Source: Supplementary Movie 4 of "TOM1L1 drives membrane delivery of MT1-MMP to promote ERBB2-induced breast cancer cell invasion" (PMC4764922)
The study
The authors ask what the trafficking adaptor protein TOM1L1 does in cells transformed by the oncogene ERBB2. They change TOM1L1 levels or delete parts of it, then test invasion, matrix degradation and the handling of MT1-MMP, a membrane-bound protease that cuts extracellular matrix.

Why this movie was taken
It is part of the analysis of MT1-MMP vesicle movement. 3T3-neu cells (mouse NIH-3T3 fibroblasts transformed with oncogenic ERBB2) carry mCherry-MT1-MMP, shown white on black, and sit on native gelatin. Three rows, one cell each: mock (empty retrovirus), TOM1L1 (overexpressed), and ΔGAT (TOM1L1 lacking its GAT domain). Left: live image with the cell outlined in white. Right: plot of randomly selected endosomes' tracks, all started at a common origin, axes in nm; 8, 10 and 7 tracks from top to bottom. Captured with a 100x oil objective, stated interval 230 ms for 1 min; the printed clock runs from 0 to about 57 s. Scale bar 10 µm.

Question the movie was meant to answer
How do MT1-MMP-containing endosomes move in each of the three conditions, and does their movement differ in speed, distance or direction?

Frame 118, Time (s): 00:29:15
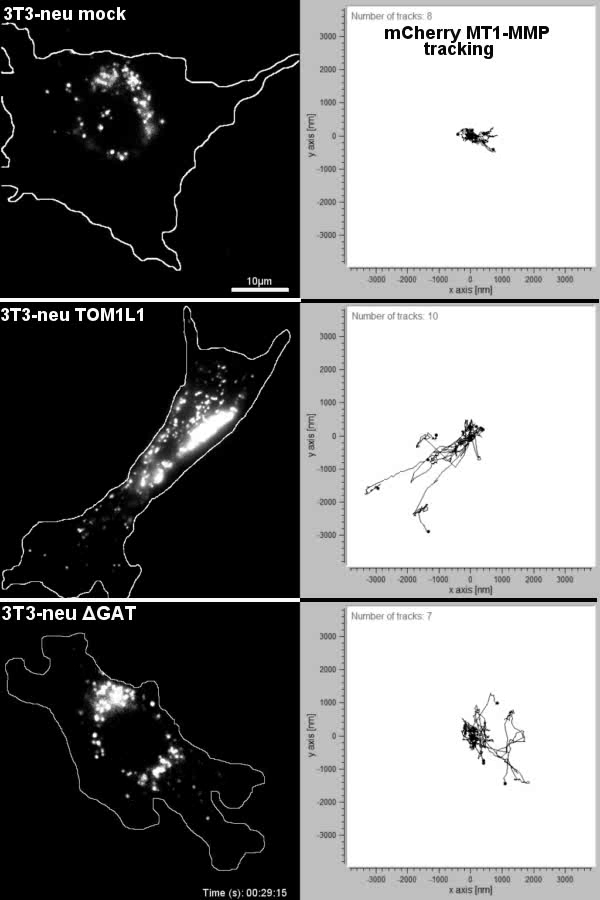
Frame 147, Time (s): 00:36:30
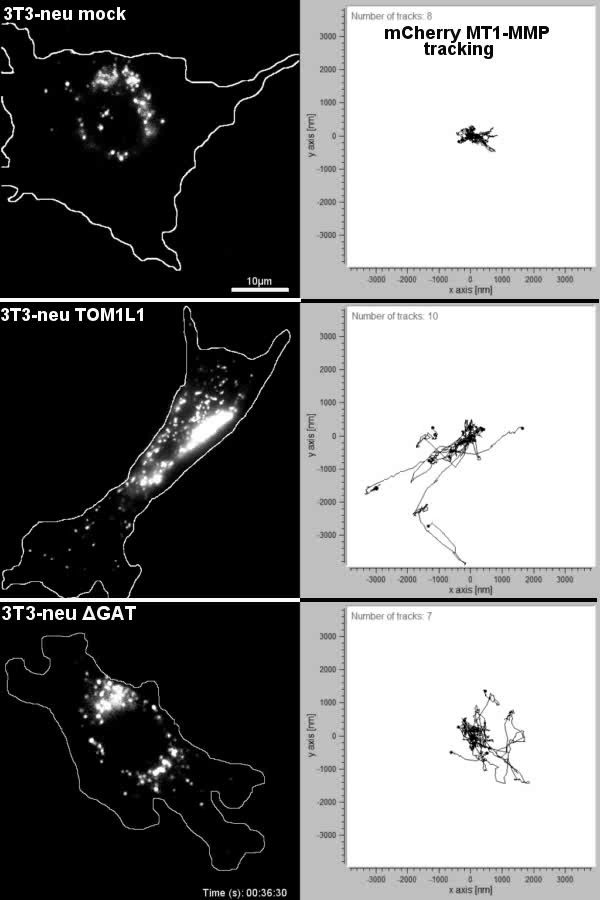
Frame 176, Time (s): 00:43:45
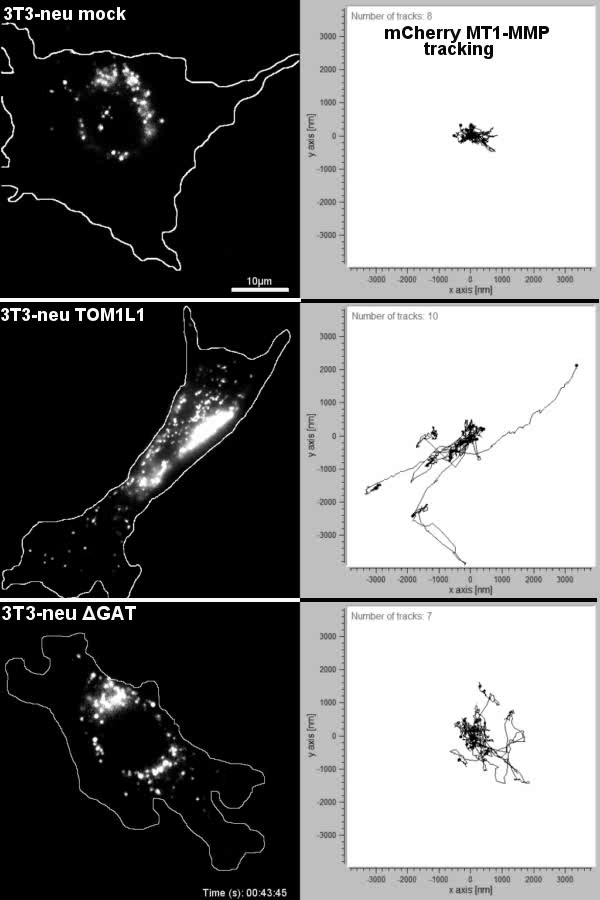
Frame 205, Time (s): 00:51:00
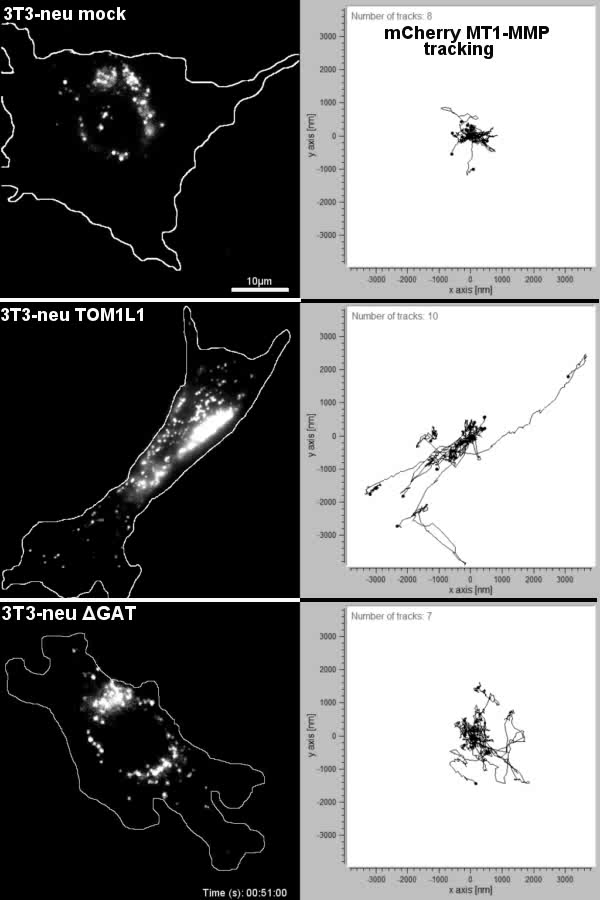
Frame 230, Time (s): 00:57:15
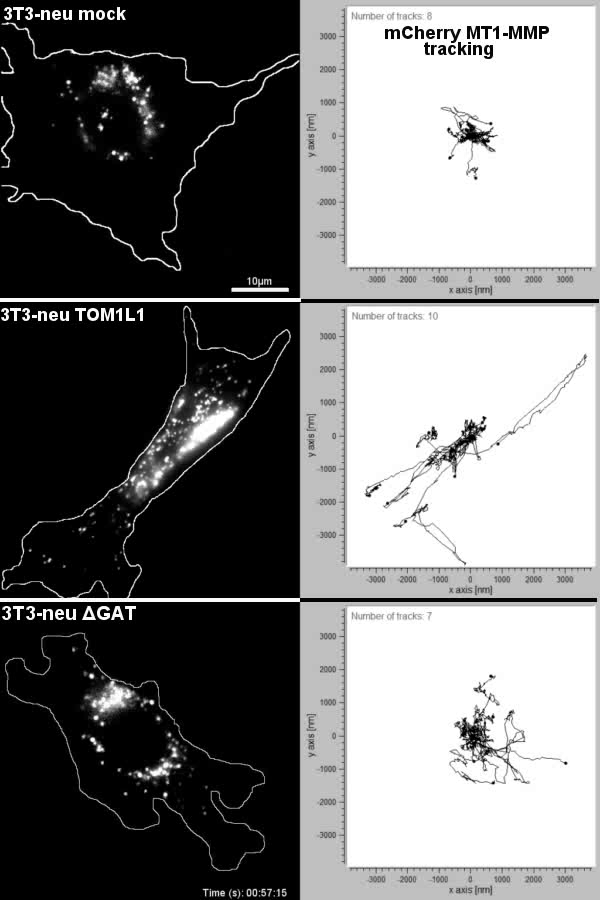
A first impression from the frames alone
One MT1-MMP endosome makes a multi-micrometre inward trip, waits about 3 s, then goes back outward along nearly the same route. Frames show the track reaching about 4.4 µm on the plot axes through runs and pauses on one heading. It halts around 46 s, then returns to about 0.9 µm by the end, close beside its outbound line. Notes matched it to a live endosome moving toward the cell body and back. Direction survived several pauses but flipped completely after one stop. This looks more like a switch of motor team than random tug-of-war at every pause, which is inference. The round trip delivers almost no net transport, so extra TOM1L1 may raise shuttling rather than directed delivery.

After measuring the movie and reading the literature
A protease-carrying endosome goes in and back
One protease-carrying vesicle in one TOM1L1-overexpressing cell really does travel a few micrometres toward the cell centre, stop for about three seconds and come back, but this is ordinary two-way transport that the paper already reports and plots, and a single turn cannot show a switch of motor team.

Missing tests first. The claim of a motor-team switch needs labelled microtubules and acute motor inhibition, which this movie lacks. Its statistical prediction could be tried and found no support.

What is seen is one vesicle making one verified turn. A plotted endosome in the TOM1L1 cell runs inward from about 31 s, reaches 4.4 µm from the plot origin at 45.5 s, stays put for about 3.2 s, and ends at 0.9 µm. An independently tracked live spot matches the plotted marker in 107 of 107 frames, with correlations above 0.999, and remains separate through the turn. The return is therefore not a second endosome.

Three qualifications follow. The plot axes and the scale bar disagree 1.5-fold (4.2 or 2.7 µm). The two legs lie about a pixel apart, so a single microtubule cannot be claimed. And the earlier part of the plotted line is probably another vesicle: a spot of matching brightness made an outward trip at frames 27-57 and returned, but the plot shows none of it. The vesicles overlap before frame 124, so the hand-over is inference.

The mechanism is untested. In the TOM1L1 cell, heading after a pause was kept in 49 of 92 cases, and in 15 of 27 when only isolated spots were used. Neither differs from chance. Some numbers lean toward memory: pauses before reversals were longer in TOM1L1 (4.75 against 2.25 s, p = 0.43) and mock kept heading in 15 of 23. The dGAT cell leans the other way, and thresholds change the result. These data neither show nor exclude memory. In vitro, dynein and kinesin alone give longer pauses before reversals (5.2 against 2.4 s), although simulation did not reproduce that difference. A long stop before a flip cannot tell the models apart.

The behaviour is not special to TOM1L1. Automated tracking finds out-and-back tracks in Movie 6 mock (6 of 47), TOM1L1 (13 of 120) and dGAT (3 of 28) cells. Kymographs support only some of them: at least 5 of 13 TOM1L1 and about 3 of 6 mock. Whether TOM1L1 raises shuttling over delivery stays untested.

The source paper already reports increased 'long-range bi-directional trafficking' and prints this line in Figure 6a. It does not analyse reversals and names no motor. This is a genuine, ordinary example of two-way endosome transport. What remains is a caution about track identity and scale in the display.

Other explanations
1. Motor-team switch instead of competition between motors (about 10% as the specific cause). It needs labelled microtubules and acute dynein or kinesin inhibition; neither is available. For: 3 pauses kept the heading and 1 longer stop flipped it. The proposed statistical test was run. TOM1L1 cell, runs above 0.5 µm: same heading in 49 of 92 (p = 0.60); pauses under 2 s, 21 same and 14 reversed; longer, 28 and 29 (Fisher p = 0.39). Only isolated spots, no neighbour within 6 px: 15 of 27 same (p = 0.70), median pause 1.25 s same and 2.6 s reversed (p = 0.71). Numbers leaning the other way, none significant: longer median pauses before reversal in TOM1L1 (4.75 against 2.25 s, p = 0.43); heading kept in mock 15/23 (p = 0.21) and, above 0.8 µm, 8/10 (p = 0.11); TOM1L1 outer lobe 14/21 (p = 0.19). dGAT leans opposite, with shorter pauses before reversal (2.0 against 3.0 s, p = 0.051), gone in isolated spots. So memory is neither shown nor excluded.
In vitro, vesicles with only dynein and kinesin have longer reversal pauses (5.2 s) than non-reversal pauses (2.4 s), so the pattern does not separate the models; that paper's own simulation did not reproduce the longer pauses, and its authors suggest the tug-of-war may be stabilised.
2. Second endosome on the return: rejected for frames 124-230.
3. Stage or cell drift: rejected, neighbours do not move with it.
4. Obstacle, contact or microtubule end at the turn: other spots lie within 6-7 px; untestable.
5. TOM1L1 raises shuttling rather than delivery: one track cannot test it; TOM1L1 11/36 and dGAT 11/33 are similar, mock 2/10 is lower but tiny.

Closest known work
PMC4764922 (source, opened): same track plotted, bidirectionality stated; pauses and reversals not analysed. PMC10662051 (opened), nearest mechanistic result: purified dynein and kinesin-3 on vesicles give runs, pauses and reversals; 81% of 145 reversals follow a pause and those pauses are longer. Same motif, but in vitro with known motors. PMC11816416 (opened): review; kinesins carry MT1-MMP vesicles outward and dynein/dynactin carries the same vesicles inward in macrophages. PMC9452499 (opened): bidirectional late endosome/lysosome transport. PMC9355896 (opened): KIF3A/KIF13A move MT1-MMP vesicles; passages read do not treat reversals. PMC12937800 (opened): pauses as motor-engaged states in mainly unidirectional cargo. Left as new: only a probable identity change and a scale conflict in the displayed track.

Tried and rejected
Local darkest-ink marker tracking stalled on persistent ink and was replaced. Continuous identity of the live spot before frame 124 fails at the merged doublet and rests on brightness only. The plot does not follow the bright vesicle's first excursion even from that vesicle's own start. Pause memory at other speed thresholds, TOM1L1 cell, same heading: 115 of 264 at 0.2, 86 of 164 at 0.3, 65 of 113 at 0.4 µm/s. At 0.2 the excess of reversals sits in gaps under 1 s (21 of 70 same), which I read as jitter. The direction of the result depends on the threshold. Literature searches found no MT1-MMP reversal study.

